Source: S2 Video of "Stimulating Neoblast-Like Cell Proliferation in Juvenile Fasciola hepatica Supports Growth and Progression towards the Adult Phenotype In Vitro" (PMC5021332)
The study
The authors hatch (excyst) juvenile liver flukes, Fasciola hepatica, a parasitic flatworm, from their cysts in the laboratory, keep them in different culture media with or without animal serum, and follow their survival, size, anatomy, cell division, secreted proteins and behaviour over weeks to months.

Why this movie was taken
It is one of two movies recording how cultured flukes move; the other shows flukes at 39 days. Here a single live fluke has been kept for 205 days in RPMI medium with 50% chicken serum. Culture was at 37°C with 5% CO2. The view is one greyscale panel, with the worm pale on a dark background; no fluorescent marker or drug treatment is mentioned. Routine worm images in the study were taken with a Leica MZ125 microscope and a Unibrain Fire-i camera, probably also used here. The movie has 114 frames of 640 by 480 pixels; frame interval and scale are not stated, and no clock or scale bar is visible.

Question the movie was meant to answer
How does a fluke move, and how does its body shape change, after this long in culture?

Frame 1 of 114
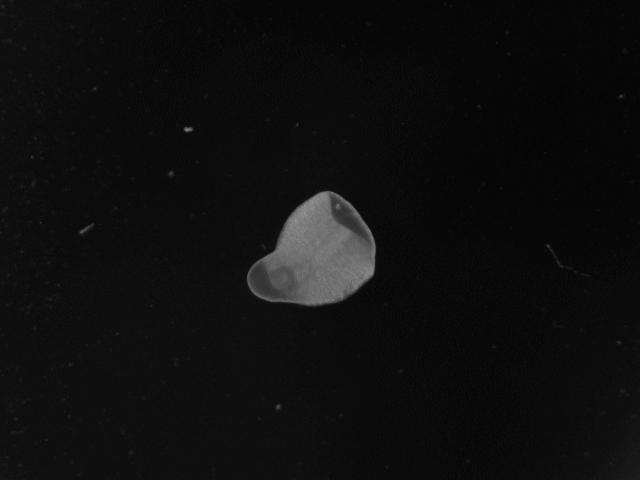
The system is a whole juvenile liver fluke, a soft flatworm that moves by working its body-wall muscles against its own tissue and fluid. Beneath the spiny, syncytial tegument lie circular, longitudinal and diagonal fibres. In flukes generally, circular contraction narrows and lengthens the body, while longitudinal contraction shortens and broadens it. An oral sucker at the front tip and a ventral sucker behind it can grip a surface, so extension, attachment and shortening can combine into crawling. A nervous system with paired anterior ganglia and longitudinal cords coordinates this. In a host, such movement carries the juvenile through gut wall and liver. The movie asks whether a worm can still do it after 205 days in chicken serum medium, with no tissue to burrow through.

The fluke now looks contracted and broad, its wide, leaf-like body tapering abruptly into a short, blunt lobe. That lobe is probably the anterior cone, because a ring resembling the ventral sucker sits near its base; the oral sucker is not clearly resolved. The tegument's outline appears continuous, without an obvious tear. Dark areas in the lobe tip and at the opposite margin could be translucent tissue, fluid or folds. One frame cannot show whether this shape is active contraction or rest.

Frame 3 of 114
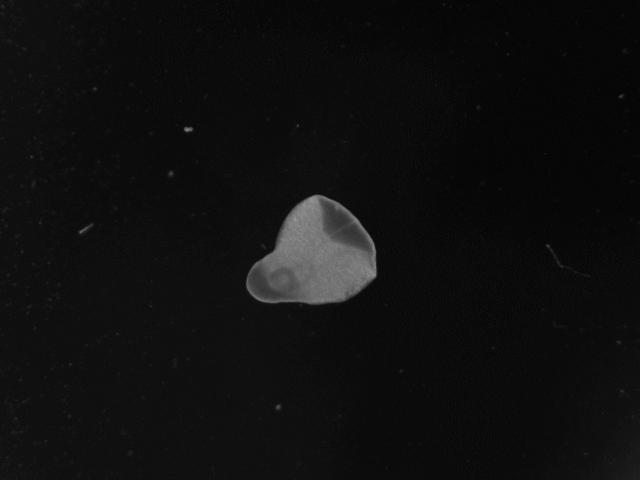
The fluke is actively reshaping itself without crawling: it appears to curl its posterior margin, the end opposite the presumed anterior lobe. The dark area there grows by about half in two frames, and its inner edge cuts inward as two straight lines meeting near the midline, like creases in a bending sheet. Pale tissue just ahead of those lines does not slide forward, and the outer rim retreats only slightly. Displaced parenchyma or fluid should drag neighbouring tissue along, so a shaded, turned-up margin fits better than a filling cavity. Longitudinal fibres contracting more on one face than the other would probably bend the edge this way. A translucent, fluid-filled margin is not excluded in a single view.

A thin straight strand now runs across the dark area from the meeting point of the creases to the rim. It could be a midline canal or ridge on the bent flap, or a tether of muscle. The rim remains continuous, with no visible rupture. The ring resembling the ventral sucker and the front lobe shift little, so there is no clear extension–attachment–shortening step yet.

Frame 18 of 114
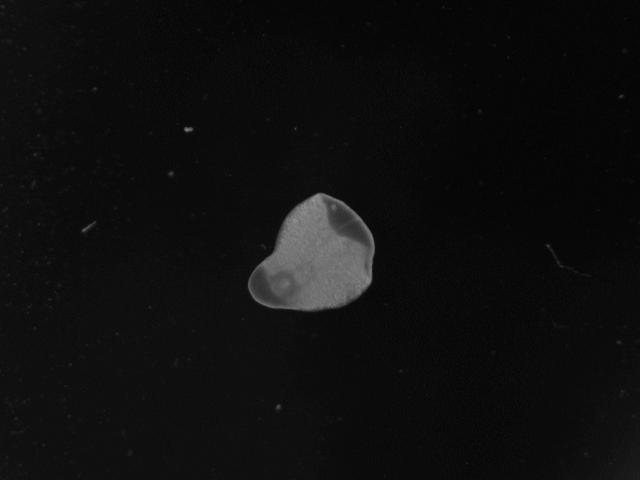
The fluke keeps its rear margin curled for most of the interval and then begins to release it: the dark area first enlarges a little, holds, and only in the last couple of frames shrinks by about a quarter. That abrupt onset suggests muscle relaxing or contracting rather than progressive tearing. The strand shortens but still spans the flap to the rim. The small pale knob near the rim has been there from the start and keeps nearly the same place as the flap's inner edge moves, so it may be a particle or an attachment at the rim rather than part of the advancing tissue.

At the same time the fluke broadens slightly. The presumed anterior lobe widens, the flank beside it bulges, and the rear margin beside the flap dents inward, consistent with mild longitudinal shortening. The outline does not shrink, although thickness cannot be seen. Reversal of the dark area is what a bending margin would do, but a reversible clear space would do the same. The ring resembling the ventral sucker barely shifts, so this remains in-place reshaping, not crawling.

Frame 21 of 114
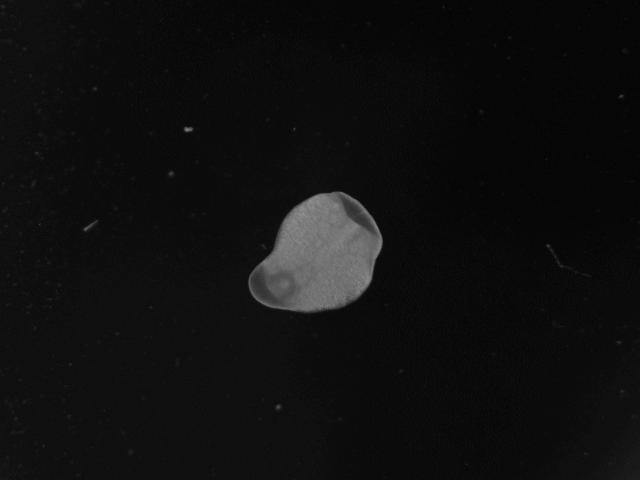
The fluke continues to unroll its rear margin, and the body grows backward as the dark area shrinks to a thin crescent. The dark area roughly halves, fastest at first, while the rear rim moves out by about 7% of body length and the projected outline enlarges by a similar share. Tissue just ahead of the old crease stays in place, so the new pale surface appears at the hinge instead of being pushed from the middle of the body. Relaxation of the longitudinal fibres that held the curl would probably allow this, since a flattening flap adds visible area without any fluid having to arrive.

Pale surface spreads first along one side and passes behind the knob, which stays visible as a bright point almost where it was. The knob therefore does not move with the flap and is more likely a particle lying over or under the worm. The strand shortens and fades but still crosses the crescent. The angular shoulder rounds off, while the lobe and the ring resembling the ventral sucker stay in place. A gripping sucker could be holding the front still, but attachment is not visible, and the worm has not travelled.

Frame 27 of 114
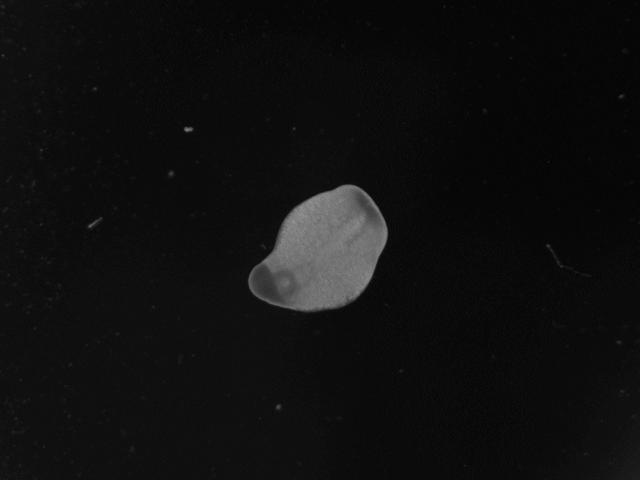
The fluke lengthens by about 7% from a nearly fixed front: its presumed posterior margin pushes steadily outward while one flank flattens and becomes mildly concave. Overall width hardly changes, so this is better explained by the rear margin finishing its unrolling, with longitudinal fibres relaxing, than by a squeeze driving tissue backward. The rear dark area loses its sharp edge and fades to a narrow shadow, as a crease would when the surface levels out.

A pale ridge flanked by darker grooves now runs inward from the rear along the same line as the fading strand. Strand and ridge are therefore probably one midline structure, perhaps an excretory canal or the tissue beside it, seen first on the bent flap and then on the flattened body.

Meanwhile the dark area in the front lobe becomes slightly larger and more sharply bounded, its straight border coming close to the ring resembling the ventral sucker. The lobe may be bending as the rear flattens. The ring itself stays in place and the front has not advanced, so this is still not crawling.

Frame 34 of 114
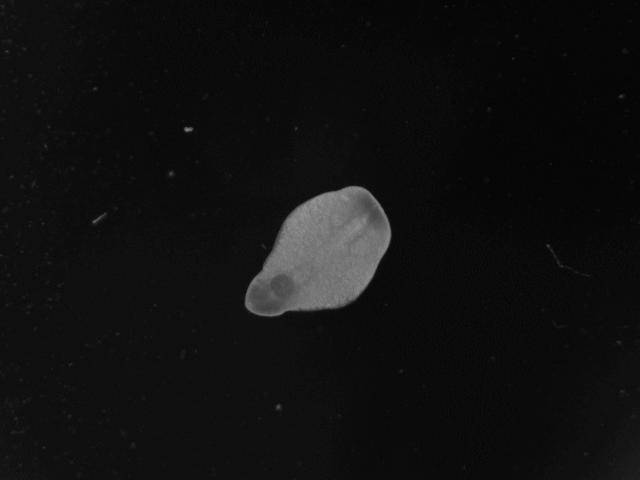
The fluke now extends its front end, the first clear anterior reach in the movie. After little change until frame 31, a notch forms at the base of the presumed anterior lobe. Within three frames the lobe lengthens by nearly a tenth of the body and swings to one side as a blunt cone. Circular fibres at the neck probably help push it out, with unequal longitudinal contraction steering the tip. The lobe also seems to unbend: its dark area had a straight, sharp border that cut across the front of the ring resembling the ventral sucker, and this border dissolves as the lobe extends, leaving the whole ring visible. A clear space lying ahead of the sucker could hardly hide part of it, whereas a folded lobe could. The rear does not retreat and even edges outward, so the worm elongates without yet crawling.

The ring moves forward far less than the tip and becomes a well-defined dark disc as its pale centre fades. The sucker's cup may be opening, changing tilt or pressing on the dish, although grip cannot be seen. The ridge and grooves at the rear sharpen, making an internal canal more plausible than a passing surface crease.

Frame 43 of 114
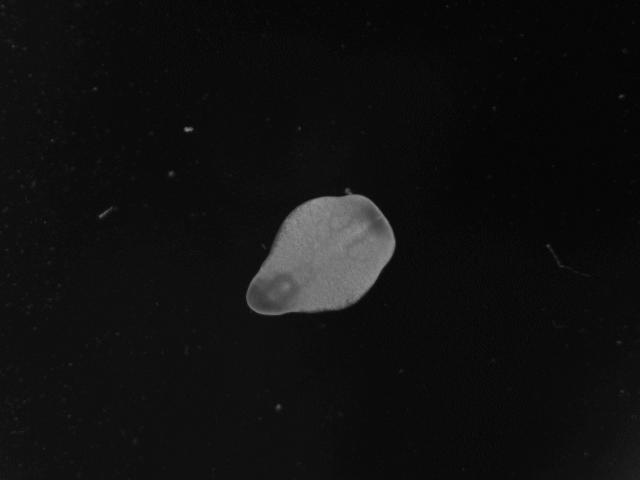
The fluke completes its anterior reach and then shortens from both ends, mainly the rear. Until frame 36 the front cone keeps extending while the posterior margin bulges outward, and the worm reaches its greatest length so far, over a third longer than when its rear was curled. Both ends then draw back: the front tip by about 5% of body length, early and then slowing, and the rear by more, fastest near the end as its opposite shoulder pulls inward. Longitudinal fibres probably relax together for the elongation and then contract unevenly. Because the two ends extend and withdraw around a middle that stays put, crawling is still not established.

The notch behind the presumed anterior lobe smooths out, so lobe and body form a continuous taper. The ring resembling the ventral sucker regains its pale centre without shifting appreciably, so its cup has probably changed shape or tilt. Branching dark lines now appear beside the posterior ridge; they could be gut caeca or excretory canals, and favour an internal structure over a simple surface fold.

A speck emerges where the shoulder withdraws, at the place where a bright point had been visible over the body, so uncovered debris is much likelier than expelled material.

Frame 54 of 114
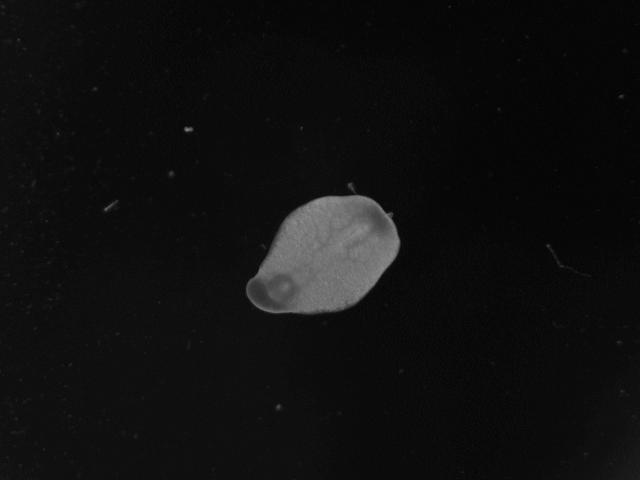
The fluke lets its rear out again while drawing its front tip back slightly, so its length ends unchanged and the shortening that began earlier does not develop into a crawling step. The posterior margin creeps outward until about frame 51 and then settles, and the body becomes a fuller oval. The tip withdraws by about 3% of body length, opposite to an advance.

Late in the interval, a notch reforms on one flank and the lobe's dark area deepens and sharpens beside the ring resembling the ventral sucker. The lobe is probably beginning to bend or contract there; the ring stays in place as its rim becomes clearer.

Branching dark lines now continue forward from the posterior ridge and carry side branches, which fits lateral gut branches or excretory canals and argues further against surface folds.

The earlier speck projects farther on a short stalk, and a second appears late where the ridge's axis meets the margin. That margin has not withdrawn, so uncovering explains this second speck less well; adherent debris or excreted material are both possible, but no release is visible.

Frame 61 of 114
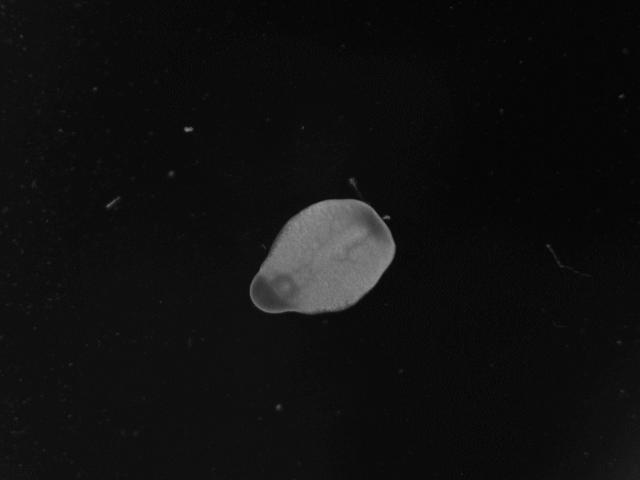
The fluke shortens almost entirely from its rear: the posterior margin draws inward by about 5% of body length, mostly between frames 58 and 61, while the front tip gives up very little. Longitudinal contraction behind the ring resembling the ventral sucker would explain this. A rear that comes forward could be the second half of a crawling step, but here no lasting advance of the front preceded it.

The front lobe changes shape first. Its dark area spreads to a nearly straight, oblique border that comes up against the ring, the lobe rounds up, and a shallow notch forms on its other flank. The lobe is probably bending, with a local circular squeeze making the waist. As the rear then withdraws, one shoulder flattens and the dark band along that margin darkens, as a rim starting to turn up would look. Bending at each end can account for both dark areas without tissue being exchanged between them, although thickness is not visible.

The first speck stays nearly still while its thread lengthens as the margin retreats, so it is probably debris tethered to the tegument rather than something being excreted.

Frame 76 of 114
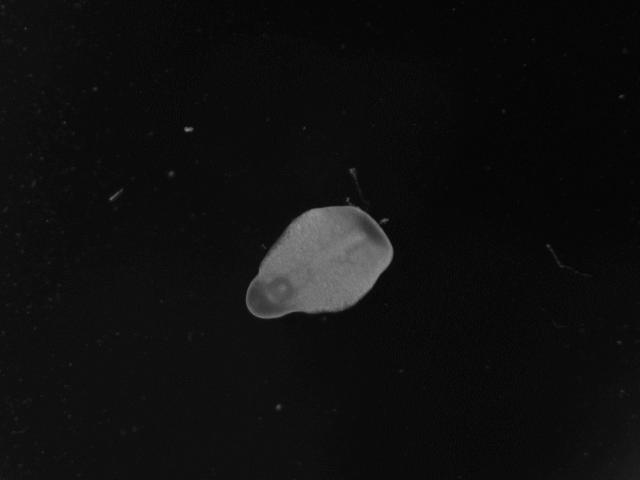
The fluke shifts slightly toward its front, the nearest thing to a crawling step so far. Its rear withdraws first and gradually, by about 4% of body length over the whole interval, probably through longitudinal contraction. The front lobe then reaches forward and to one side in a single frame step at the very end, by a similar distance, as notches deepen on both flanks of its base. A circular squeeze at this neck could drive the reach. The lobe also seems to unbend, since its sharp oblique border softens and the ring resembling the ventral sucker becomes visible all round. The ring moves forward with the lobe by about half as much as the tip, so it is not a fixed anchor in this step. Rear withdrawal followed by frontal reach fits crawling, but one small shift with no visible grip could also be sliding.

The rear dark area deepens and regains a sharper edge as the margin withdraws, consistent with renewed curling.

Another speck emerges at the retreating shoulder, where bright points had been showing over the body, which supports uncovered debris. The first speck drifts outward with its thread, as does a free particle farther off, so medium movement probably contributes; other debris on the dish stays put, so the worm's own shift is real.

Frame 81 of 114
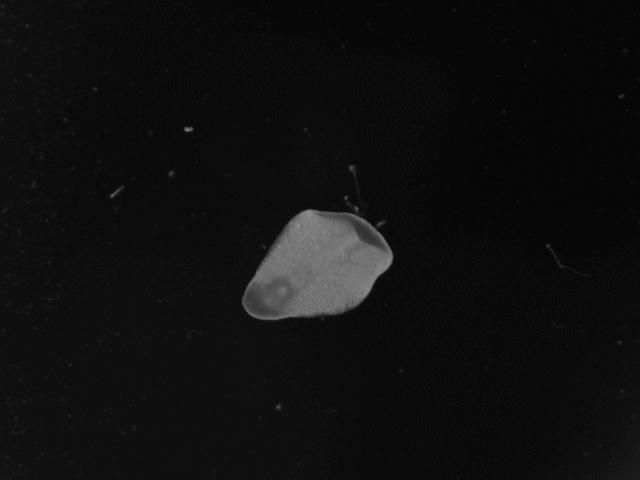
The fluke curls its rear margin again, while its front lobe merges back into the body. The rear rim draws inward by about 4% of body length, mostly in the first half of the interval, and the dark area gains a sharp, angular inner edge that spreads along the margin to the withdrawing shoulder. The branching lines and pale tissue just ahead of that edge stay where they were. The margin is therefore probably bending at a hinge rather than pulling its internal tissue forward, and the pointed corner formed at the shoulder is what a folded edge would make. Uneven longitudinal contraction, stronger on one face, could do this. Recurrence at the same site suggests a preferred bending line, perhaps because the thin rear margin is the most flexible part.

The opposite flank dents beside the rear corner, probably through local contraction. Meanwhile the notches behind the front lobe smooth out and its tip edges forward, as expected if the neck squeeze relaxes. The ring resembling the ventral sucker barely moves and the rear corner largely holds, so the earlier shift toward the front does not continue into a clear crawling step.

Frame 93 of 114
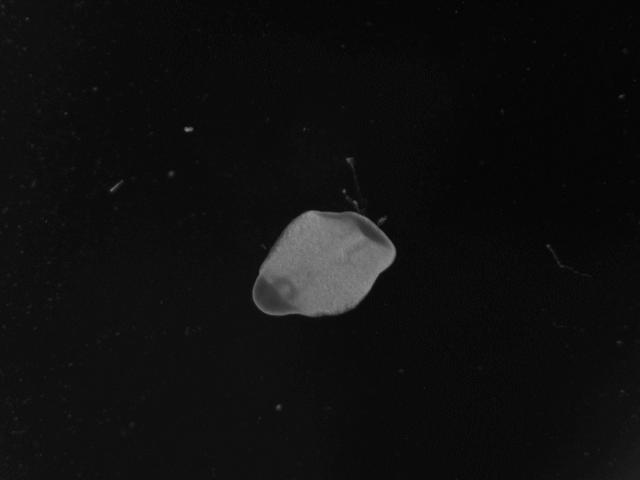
The fluke draws its front end back by about 7% of body length, steadily rather than in a jerk, while the rear corner edges slightly outward. The body becomes shorter and rounder, as longitudinal contraction of the part ahead of the ring resembling the ventral sucker would produce. The ring itself moves rearward only slightly: the tip closes on it, and the lobe's straight dark border comes to overlap its front edge. The lobe is probably folding back toward a sucker region that almost holds its place. This retreat reverses the tip's earlier advance, making it look more like back-and-forth reaching than the start of crawling.

The border sharpens as the tip withdraws. Notches appear later, first on one flank and then the other, so a circular squeeze at the neck probably follows the retraction rather than starting it. The dent beside the rear corner softens and the rear dark area narrows slightly as the margin begins to ease outward. The posterior ridge and its dark, branching lines stay clear, consistent with internal canals or gut. The threaded speck drifts farther out while the nearby margin barely moves, again suggesting medium flow.

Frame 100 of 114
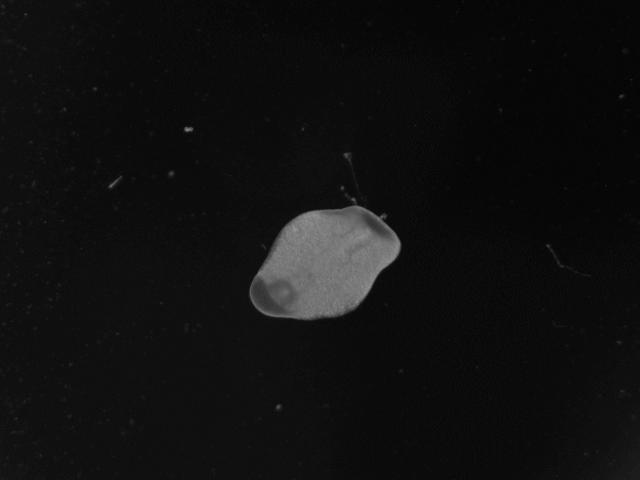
The fluke relaxes and spreads, reversing its recent shortening by about 7% of body length. Nearly all of this comes from the rear, whose margin and corner push outward mainly between frames 96 and 99; the front tip edges forward only a little. Relaxed longitudinal fibres, letting the curled margin unroll and the body flatten, would explain a larger outline on every side better than circular squeezing would, although thickness is not visible.

At the rear, the dark band along the margin breaks up, the remaining pocket narrows and blurs later, and the shoulder's sharp corner smooths. Tissue just ahead of the crease again stays still while the rim moves out, so the margin is probably swinging back down at its hinge rather than being refilled. Repeated, clean reversal argues against a tear. The front dark area shrinks only slightly and the neck notches soften.

The dent beside the rear corner deepens again, probably through local contraction. The ring resembling the ventral sucker barely moves, and the opposed extension gives no clear crawling step.

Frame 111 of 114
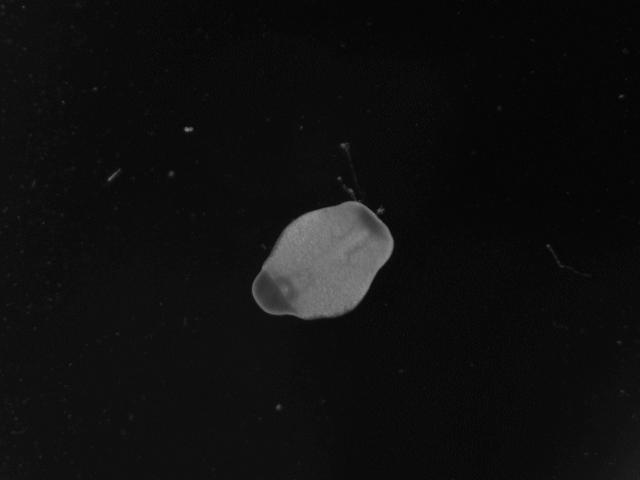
The fluke draws its rear corner inward and then reshapes its front lobe, so the earlier extension partly reverses. The rear changes mostly early: the corner retreats as the opposite shoulder bulges out and the dent beside the corner smooths, leaving a blunter, more symmetric rear. Uneven longitudinal contraction, with local relaxation at the dent and shoulder, would explain this.

Only later does the front lobe's dark area expand to a sharp oblique border, which covers the front of the ring resembling the ventral sucker while the rest of the ring stays where it was. A fold of the lobe lying over the sucker would do this; a clear space ahead of the sucker would not. Notches then deepen on both flanks. As around frame 93, the neck squeeze follows the bending of the lobe. The rear dark area meanwhile blurs and shrinks slightly, so the margin there is flatter while the front bends, and the two ends are again out of step.

The posterior ridge and its dark grooves become clearer farther inward, fitting an internal canal or gut. The ring barely moves and the front tip withdraws by only about 2% of body length: the 205-day worm stays muscular, but this is still reshaping in place, not crawling.

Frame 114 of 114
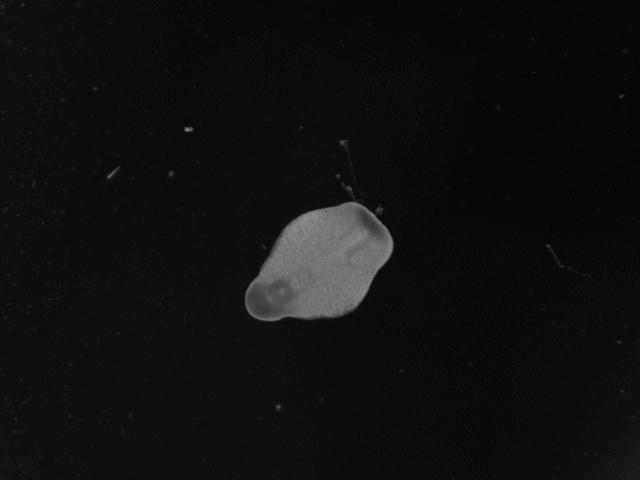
The fluke ends the movie reaching forward again: its front lobe lengthens by about 8% of body length in three frames while the rear margin stays almost still. Neck notches were already present when this reach began, so a circular squeeze there probably helps push the lobe out. The lobe also seems to unfold, as in the earlier reaches: its dark area pales and loses the sharp oblique border that had covered part of the ring resembling the ventral sucker.

The ring edges forward, but much less than the tip, so the region ahead of it stretches. It becomes a fuller dark annulus around a pale centre chiefly because its front edge is uncovered, though the cup may also tilt. A sucker that nearly holds its place while the tip extends would suit attachment, but grip is not visible.

The rear dark area and ridge barely change, so this reach does not require any change there. Extension could start a crawling step, but the recording stops before the rear follows. After 205 days the worm still shows repeated, reversible muscular reshaping, without sustained travel in this clip.

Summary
The fluke works as a soft, muscular sheet: fibres under its tegument lengthen, shorten, squeeze or bend regions of the body. Frame interval is unknown, so times are frame numbers. Early on, the rear margin appears to curl (frames 1–7), holds, then unrolls (17–27), enlarging the outline by about a fifth. The presumed front lobe first reached out and swung sideways from 31; with the rear bulging too, the worm was longest at 36, over a third longer than while curled. It shortened by 43, kept its length while its rear eased out and its front drew back by 54, and drew in its rear by 61. The rear crept forward and the front jumped forward at 76; the rear curled again by 81, and the front retreated by 93. The rear unrolled by 100, the front lobe bent by 111, and a new reach ended the movie. The ring resembling the ventral sucker drifted slowly and moved much less than either end, as a loose pivot would, but grip is never visible. Muscle actions are inferred from shape.

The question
Partly answered. This 205-day worm moves by repeated, reversible reshaping in place: regional narrowing, shortening, end-bending and front-lobe reaching. Frames 3, 27, 36, 61, 93 and 114 show these states best. It is shortest and broadest with a curled rear (about 1–17), a long leaf at 36, an oval at 54, of intermediate length at 93, and extended in front again at 114. The tip's advance at 76–81 is undone by 93, and its forward position at 114 is a fresh reach. The body's centre ends only about 7% of a body length from its start, so sustained crawling is not shown. In the companion 39-day film, flukes also mostly probe in place, with length changes on both sides of this worm's 1.4-fold range. The most active one that is clearly resolved sends a deep waist from the neck toward the rear; here notches stay at the lobe's base. Normal juvenile motility has been described as circular contraction waves travelling from front to rear (PMC4730779). One worm, without time or length scales, cannot give speed, growth, or any effect of culture age.

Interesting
1. Dark, sharp-edged areas come and go at both ends. They are probably bent or folded margins rather than filling cavities: tissue ahead of the rear crease stays still while the rim swings, the front border covers part of the ring, and a 39-day fluke shows the same creased rear, so this is not peculiar to long culture. I am fairly confident of bending, but a translucent, fluid-filled margin remains possible. Side-view or optical-section imaging would settle it.

2. The three quick reaches (31–36, 75–76, 111–114) all start from a lobe with a sharp dark border, usually with neck notches, and take one to five frames; retreats such as 81–93 take about twelve. Folding may prepare the lobe for extension. Confidence is low to moderate, because few cycles are seen. Longer timed recordings with outline tracking, and drugs that alter muscle or nerve activity, would test the order.

3. Dark branching lines run inward from the posterior ridge (clearest at 54), and threaded specks lie beside that margin. The lines are probably gut caeca or excretory canals; confidence is low. The first speck could be followed as a bright point over the body from frame 1 until it emerged near 42, so that one is probably debris, with moderate confidence; the second is less certain. Feeding a tracer dye, labelling flame cells and canals, and watching washed worms in clean medium would separate these possibilities.

